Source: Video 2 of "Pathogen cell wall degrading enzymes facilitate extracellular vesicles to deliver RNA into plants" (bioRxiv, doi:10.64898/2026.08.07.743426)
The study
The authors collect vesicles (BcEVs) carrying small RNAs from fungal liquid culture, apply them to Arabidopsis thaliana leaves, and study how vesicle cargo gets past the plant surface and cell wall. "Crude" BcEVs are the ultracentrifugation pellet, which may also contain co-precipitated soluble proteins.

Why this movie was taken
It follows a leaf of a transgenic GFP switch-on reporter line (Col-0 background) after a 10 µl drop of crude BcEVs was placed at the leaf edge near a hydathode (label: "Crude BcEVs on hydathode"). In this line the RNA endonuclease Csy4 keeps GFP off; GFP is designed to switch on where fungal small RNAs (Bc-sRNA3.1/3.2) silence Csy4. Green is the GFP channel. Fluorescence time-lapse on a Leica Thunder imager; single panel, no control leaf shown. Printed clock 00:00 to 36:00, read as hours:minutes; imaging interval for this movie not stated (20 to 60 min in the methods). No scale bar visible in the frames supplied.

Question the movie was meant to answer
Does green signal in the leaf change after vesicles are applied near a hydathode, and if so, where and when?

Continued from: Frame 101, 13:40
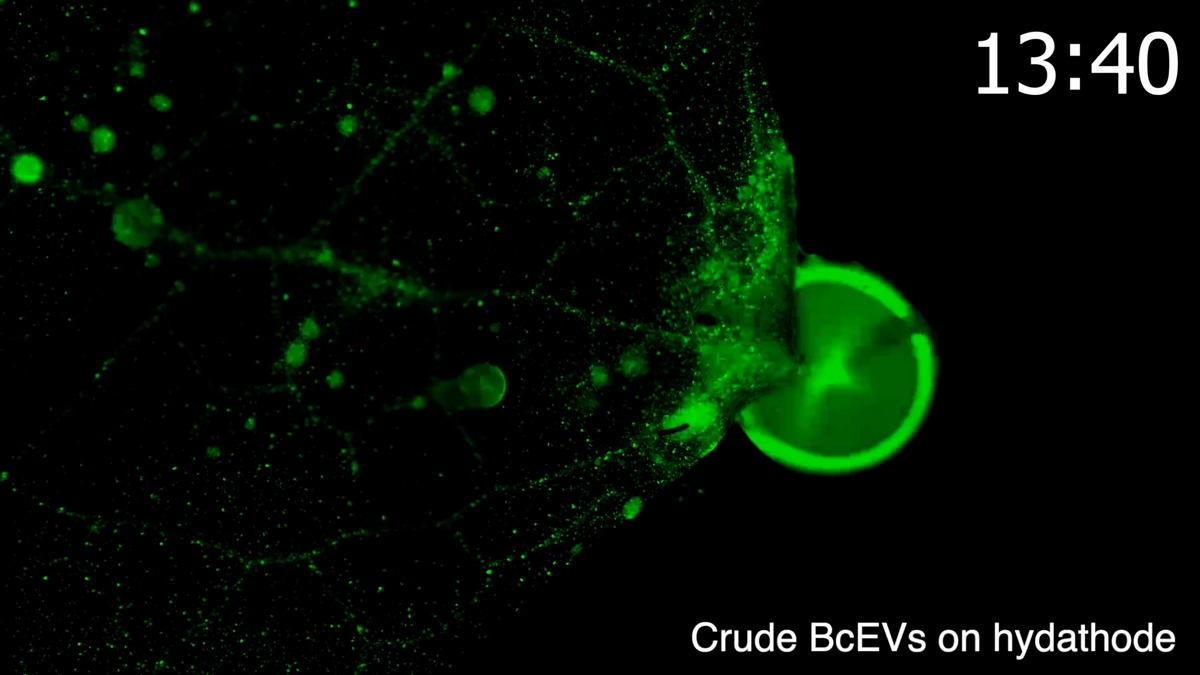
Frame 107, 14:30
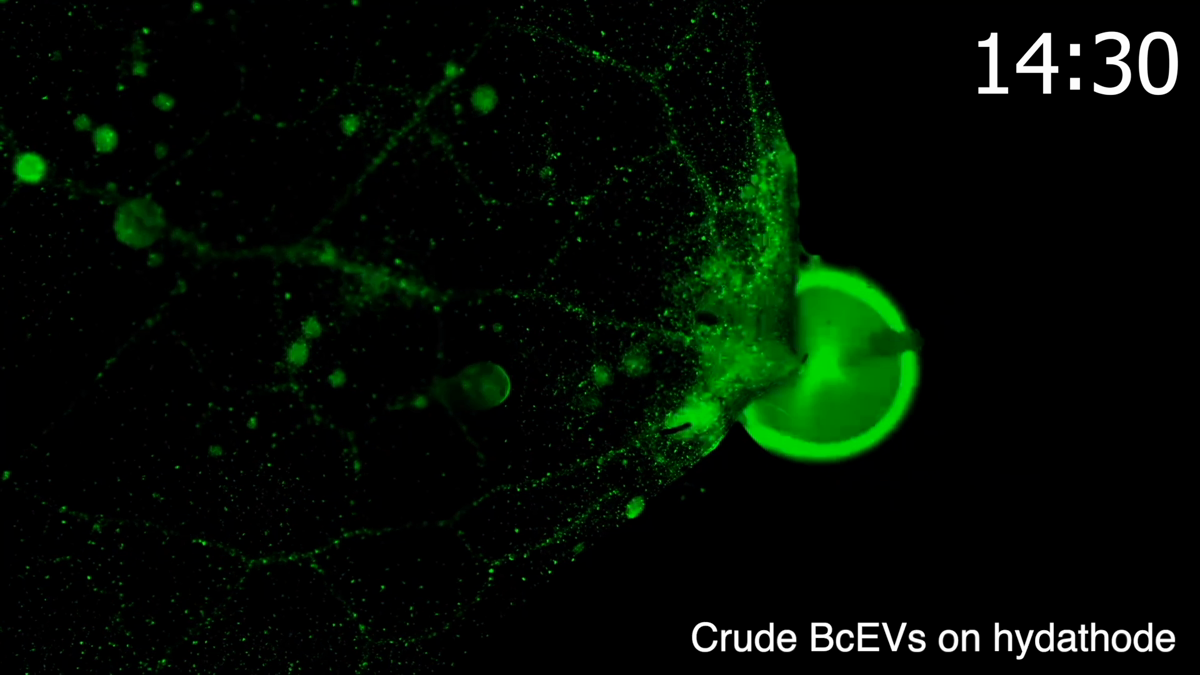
The hydathode tooth brightens by about an eighth, its quickest gain for several hours, as the applied drop shrinks against it. The adjoining margin hardly changes, so either the wettest cells are responding first, with Csy4 falling and GFP building up, or the brighter drop is lending more scattered light and soaked-in liquid to the tooth it touches.

The drop loses about 8% of its height in 50 minutes, much the same pace as at 13:40. Its attachment beside the tooth holds while the free edge retreats and the interior brightens, consistent with further concentration plus refraction. Evaporation remains the simplest cause, with some uptake possible.

The dark inclusion shifts along the outer edge and, by 14:30, protrudes beyond the retreating liquid, as the shadow-like band turns with it. It is probably a solid or gelled particle held by surface tension, too large to enter a water pore and uninformative about vesicle movement. Veins beyond the tooth show no matching gain. The large round body inward from the tooth fades by about a quarter, in keeping with drying.

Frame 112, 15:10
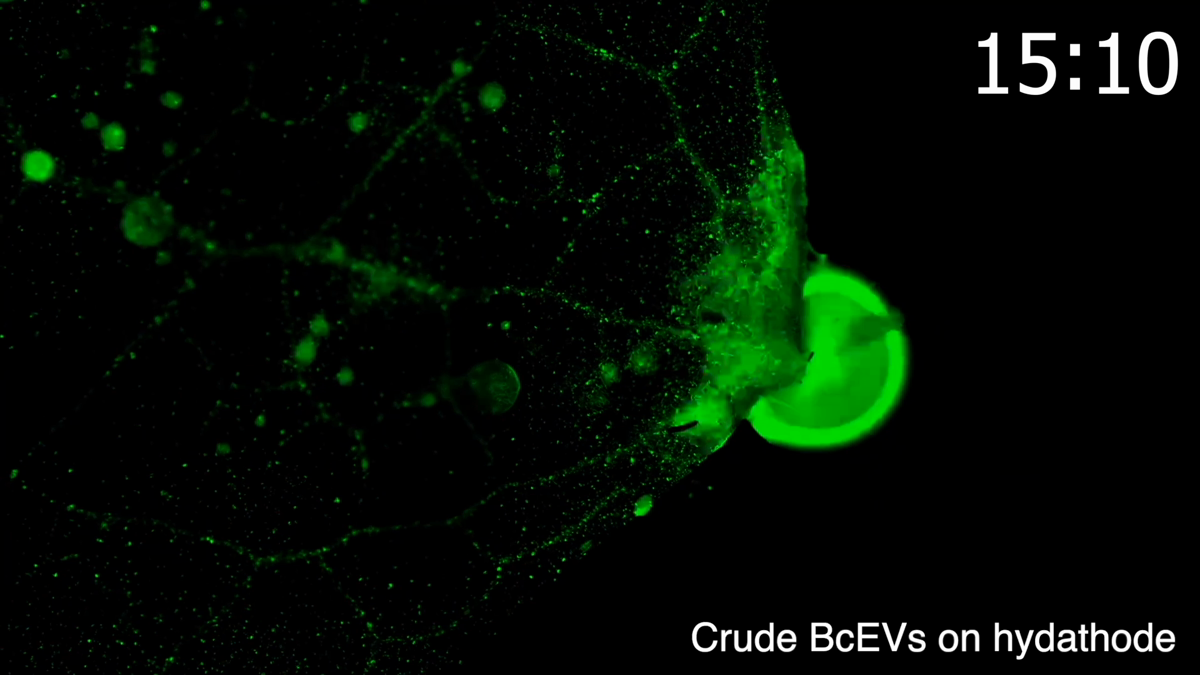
The hydathode tooth and the margin beside it brighten by about a tenth in one step, on top of their slow rise. Between 14:50 and 15:00 both shift from separate puncta to smoother, more confluent patches, bringing the tooth to almost three times its starting level, while the main and side veins change little. Epithem or mesophyll cells filling with cytosolic GFP could give confluent patches and explain the long rise, but GFP synthesis would not jump within ten minutes. The leaf edges outward over the same interval, so a tilt or focus change, or liquid spreading over or into the margin, probably explains the step itself. Later brightening with cell-shaped outlines would favour the reporter.

The applied drop loses another 6% of its height, continuing the drying. Its particle protrudes until 15:00, then tilts and draws inward along the edge by 15:10 as the bright centre broadens, which supports an optical contribution to that pattern. The large round body inward from the tooth loses most of its bright crescent, as a drying droplet would.

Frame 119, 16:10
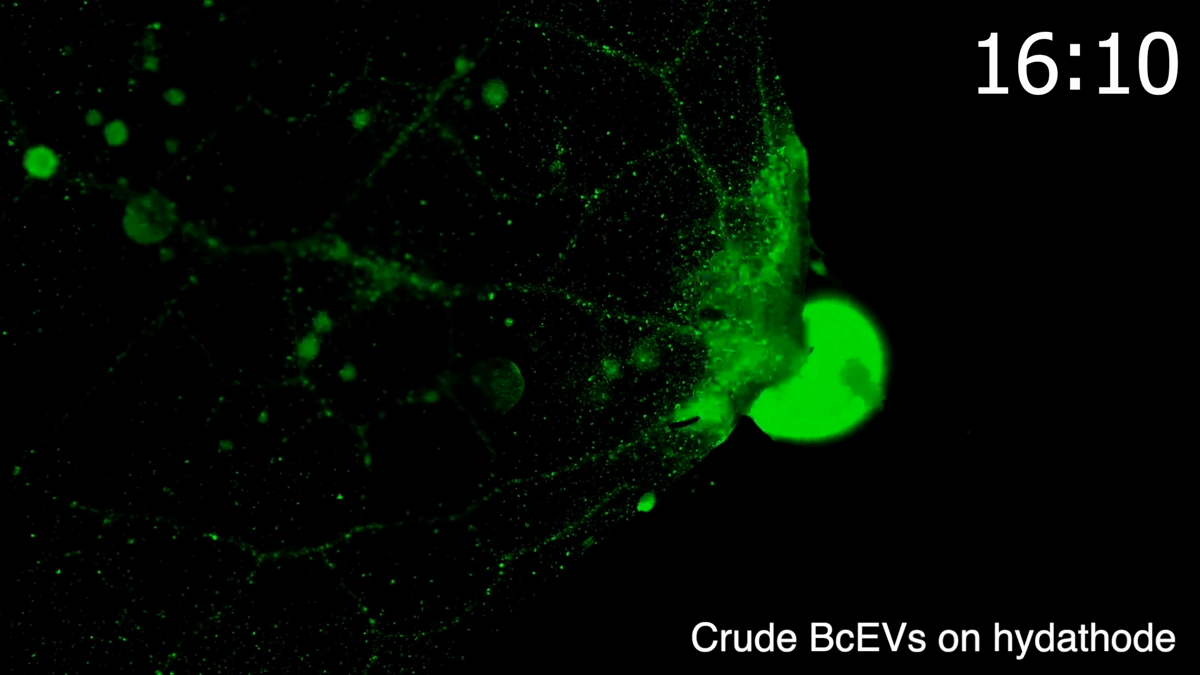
The applied drop loses part of its hold on the leaf, while the hydathode keeps its high glow and gains only a few per cent more. Between 15:20 and 15:30 the drop's upper contact line abruptly slips along the margin toward the tooth, while the lower contact holds. It leaves a small bright point where a fine projection, probably a leaf-hair tip, has stood since 00:00, so the hair probably pinned the liquid until it receded past it. Drop height falls about 18% over the hour, but much of that is the slip, so it does not measure evaporation directly. The liquid still touches the tooth tip, so wet contact narrows there without being lost.

The interior brightens until it merges with the rim by 16:10. Crude-pellet material is probably becoming more concentrated, but the signal is at the display ceiling and refraction may contribute. The free edge retreats fastest after 15:40, and the particle swings down along it between 16:00 and 16:10, so the drop has not set solid.

The tooth stays about three times as bright as at 00:00. The margin uncovered by the slip does not dim, so its glow lies in or on the leaf rather than being cast by the drop. Cellular GFP and absorbed crude liquid both fit.

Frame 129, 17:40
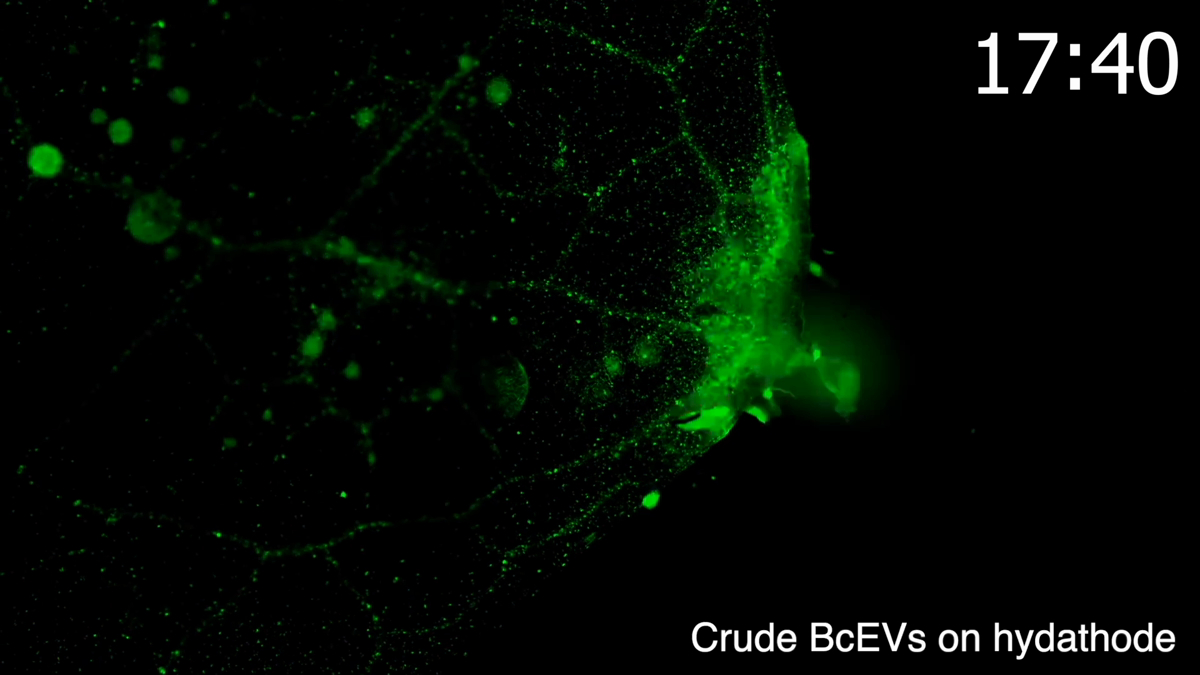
The hydathode loses most of its liquid bath between 17:20 and 17:40, and this separates real leaf signal from light lent by the drop. The tooth dims by about a tenth as the drop goes, so part of its glow was overlying liquid or scattered light, but it remains more than 2.5 times as bright as at 00:00. The adjoining margin does not dim at all. Its glow is therefore in or on the leaf: GFP-filled cells, absorbed fluorescent liquid, or both.

Until then the applied drop only shrinks, losing about a fifth of its height from 16:10 as its upper side draws down and the particle fades into the bright interior. It then collapses, exposing pointed, branched projections with films stretched between them, probably leaf hairs holding the last liquid, within a diffuse, out-of-focus halo. Steady evaporation cannot explain so sudden a loss. The film probably broke and the liquid wicked along the margin or under the leaf. Rapid uptake through the water pores is possible, but veins deep in the blade do not brighten.

A bright patch on the lower tooth edge is already present before the collapse and barely changes through it, which fits a surface deposit or pool. Vesicles left at the pores may still act, but from a shrinking reservoir.

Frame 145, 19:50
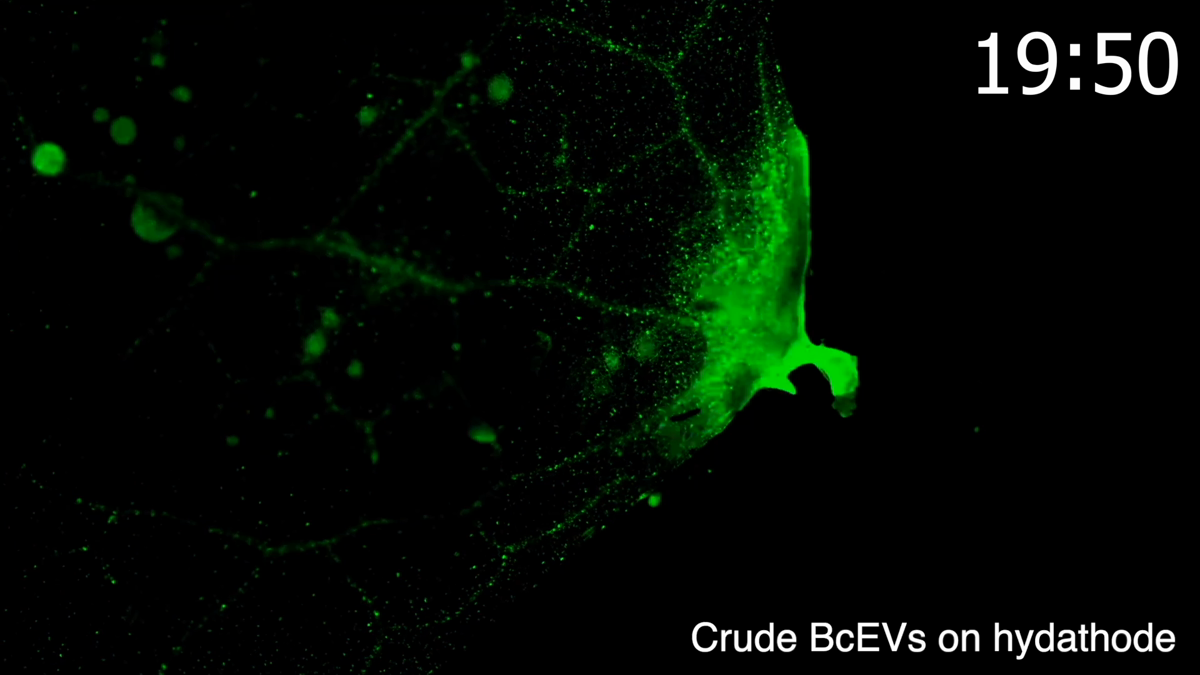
The glow around the hydathode strengthens by about a third and spreads inward, while the last free fluid hangs between leaf hairs. From 17:40 to 19:50 the tooth and margin brighten together, and the diffuse edge advances into the blade, reaching a distance of about two-fifths of the drop's height at 07:10 (up to about 1 mm if that drop was no more than 10 µl). This inward front is the clearest local response so far. Epithem and mesophyll cells switching on GFP could produce it, but the bath has just collapsed, so liquid drawn into the intercellular spaces or across the surface fits at least as well, and no cell outlines emerge.

Outside the leaf, the halo contracts and brightens into a compact mass by 19:00–19:20, as remaining liquid concentrating would. Between 19:20 and 19:50 that mass opens into an arch and a bright line appears along the margin, probably as a thinning film ruptures and retracts onto the leaf edge and hairs. Vesicles left there are probably now largely in a drying film.

The bright patch on the lower tooth edge is gone by 18:00, too fast for GFP turnover, so it was probably liquid or loose deposit. The vein stretch nearest the tooth brightens slightly, whereas the deeper main vein dims.

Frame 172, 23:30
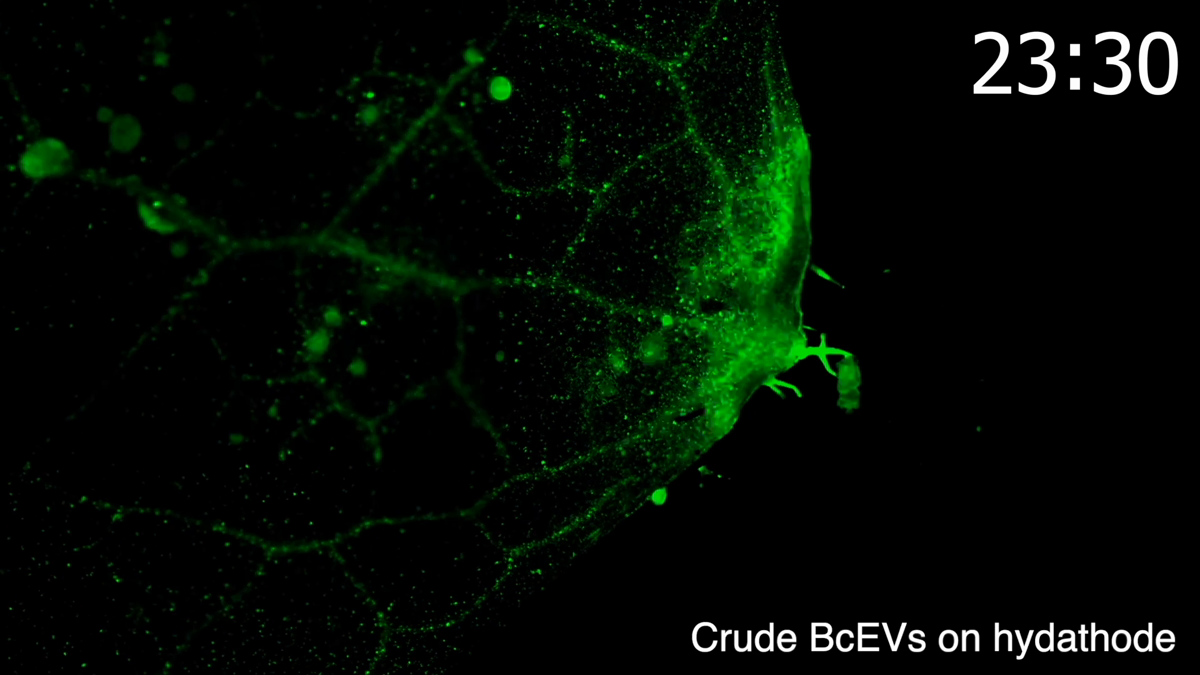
The hydathode's glow passes its peak as the last liquid dries, and the leaf's vein network begins to recover and strengthen. The tooth loses about a quarter of its signal, mostly by 21:30, and turns granular again while a darker strip opens behind its rim. Part of the peak was therefore liquid, since GFP is usually stable. Yet the tooth still glows about 2.7 times as brightly as at 00:00, and tissue farther in hardly fades, so lasting GFP or dried crude material remains there.

By 20:20 the arch has drained to expose tapered, branched arms at the tooth, shaped like Arabidopsis trichomes, single-celled leaf hairs. They had probably been holding the drop. An oval body hangs from one arm near where the drop's particle was last seen, and is probably that particle drying.

The main vein and side branches brighten, most clearly after 21:30; the vein stretches near the tooth and the upper side branch now exceed their early levels. Vein-associated cells switching on GFP at 22–23 hours is plausible. However, specks across the blade return with the veins, and a hair on the upper margin sharpens, so the leaf is partly coming back into focus. A round spot appearing on the main vein near the tooth by about 21:50 persists, and could be a droplet or a single responding cell.

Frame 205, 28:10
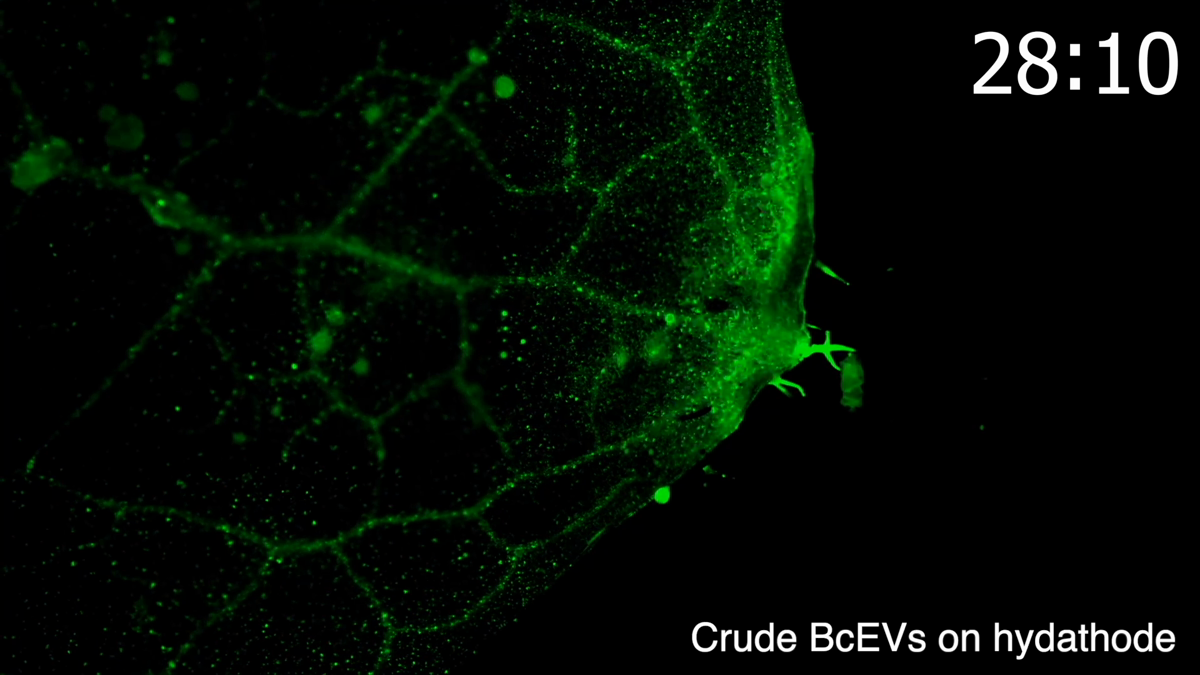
The leaf's vein network keeps strengthening well inside the blade, now the best candidate for GFP switch-on outside the tooth. From 23:30 to about 25:30 the main vein gains a more continuous glow and then levels off. By 28:10 its side branches, the lower marginal loops and a long thin branch far from the hydathode are several times clearer than at 23:30, while the tooth and margin dim by about a tenth and the leaf hairs stay constant. That contrast argues against a simple rise in illumination or exposure.

Vein-associated cells could be losing Csy4 in response to small RNA, or some other mobile signal, carried inward from the hydathode xylem. The order fits: the vein stretch nearest the tooth was already bright, the middle stretches follow, and the thin far branches come last. However, surface specks return in the same order, from the tooth inward, so a leaf settling back into focus could give the same sequence. Against focus alone, the upper side branch is now well above its earlier best, while specks around it have not recovered. Leaky expression also remains possible.

A small row of dots becomes distinct beside the main vein by 24:20 and persists; their identity is unclear. The round body farther along that vein flattens by 26:00, probably a drying droplet, so its vein stretch is weak evidence.

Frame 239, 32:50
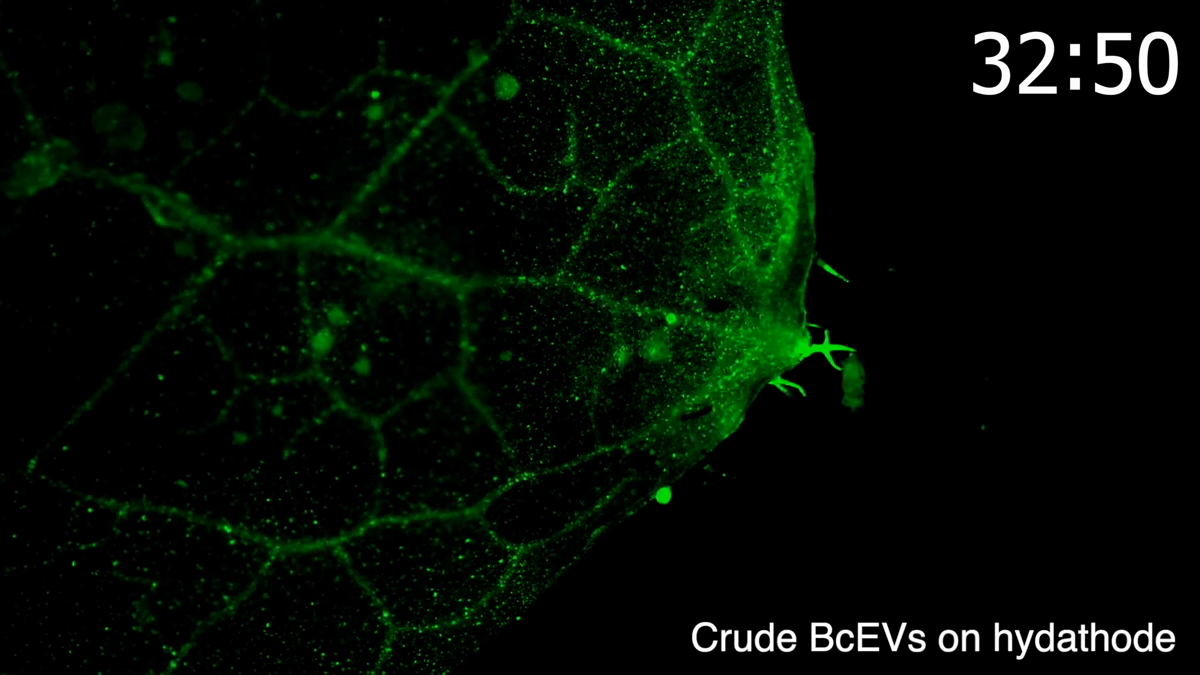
The leaf's inner vein network holds its gain and fills in, while the hydathode's glow slowly declines. The lower marginal vein nearly doubles and the fine loops below the main vein become more continuous by 32:50, but the main vein itself no longer brightens, so any vein-associated response is spreading to lesser veins or levelling off. Cells there could be losing Csy4 gradually. Blade specks change little now, so focus is a weaker explanation for this late gain than for the earlier one, though local tilt and leaky expression remain possible.

The tooth dims by about a tenth and its upper margin by about a fifth, but the tooth still glows more than twice as brightly as at 00:00. Drying of absorbed liquid, bleaching or slow loss from dying or drying cells could cause this; stable GFP alone would not. In the study's whole-leaf movie one tooth also brightens from about 15 hours and later dims, while patches within the blade keep rising, so decline at a tooth is not peculiar to this leaf.

The row of dots beside the main vein fades almost completely, and a round body on the upper side branch also dims. Both were probably droplets or loose deposits rather than responding cells, whereas the spot on the main vein near the tooth persists, still unidentified.

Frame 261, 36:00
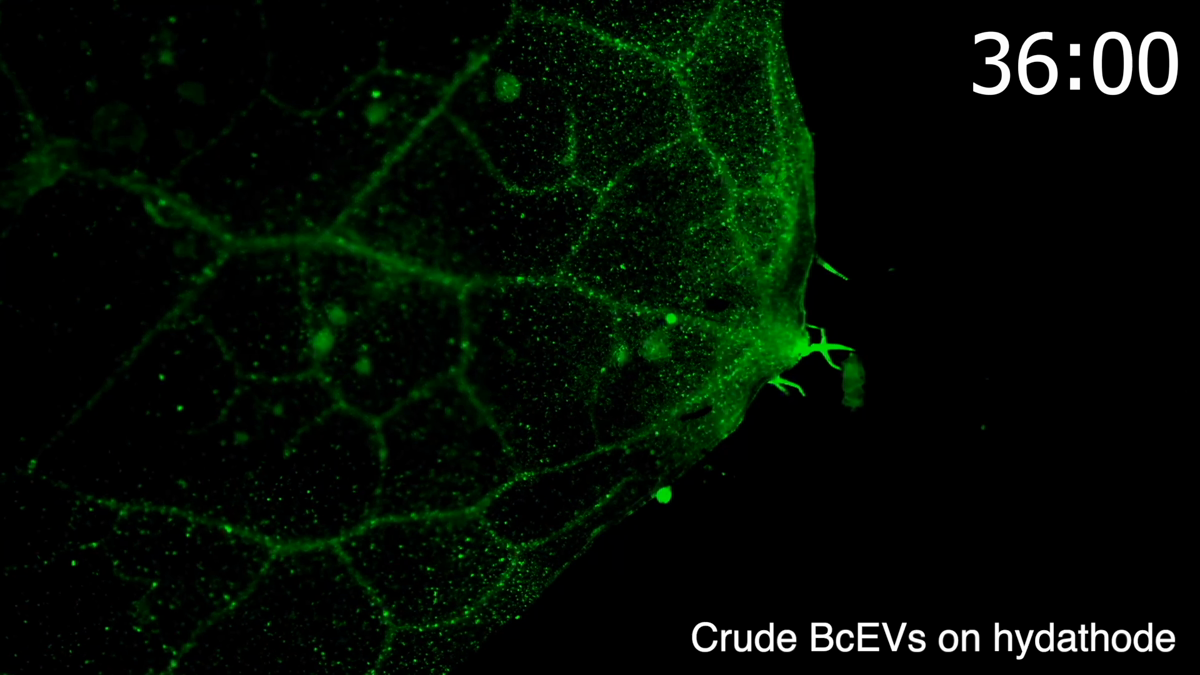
The leaf ends the movie with a lasting but fading glow at the hydathode and a vein signal that has stopped rising. From 32:50 to 36:00 the tooth dims by a few per cent and its upper margin by about a tenth, leaving them at roughly twice their 00:00 level. The main vein, upper side branch and lower marginal vein hold within a few per cent, the thin branch deep in the blade weakens only slightly, and a faint haze grows beside the veins. Vein-associated GFP that has reached a plateau fits this, as would autofluorescent xylem now held in focus.

The tapered, branched leaf hairs outside the tooth do not change, so illumination is steady and the fading of the margin is local. Crude material may still coat them.

Overall, the tooth and margin brighten steadily from the first hours, spread inward to a peak near 20 hours and then partly fade; deeper veins gain later and persist. The front at the tooth never visibly reaches those veins. This is where and when a hydathode route would be expected to act, but small-RNA entry is not demonstrated here: the drop itself is fluorescent, and a control leaf would be needed.

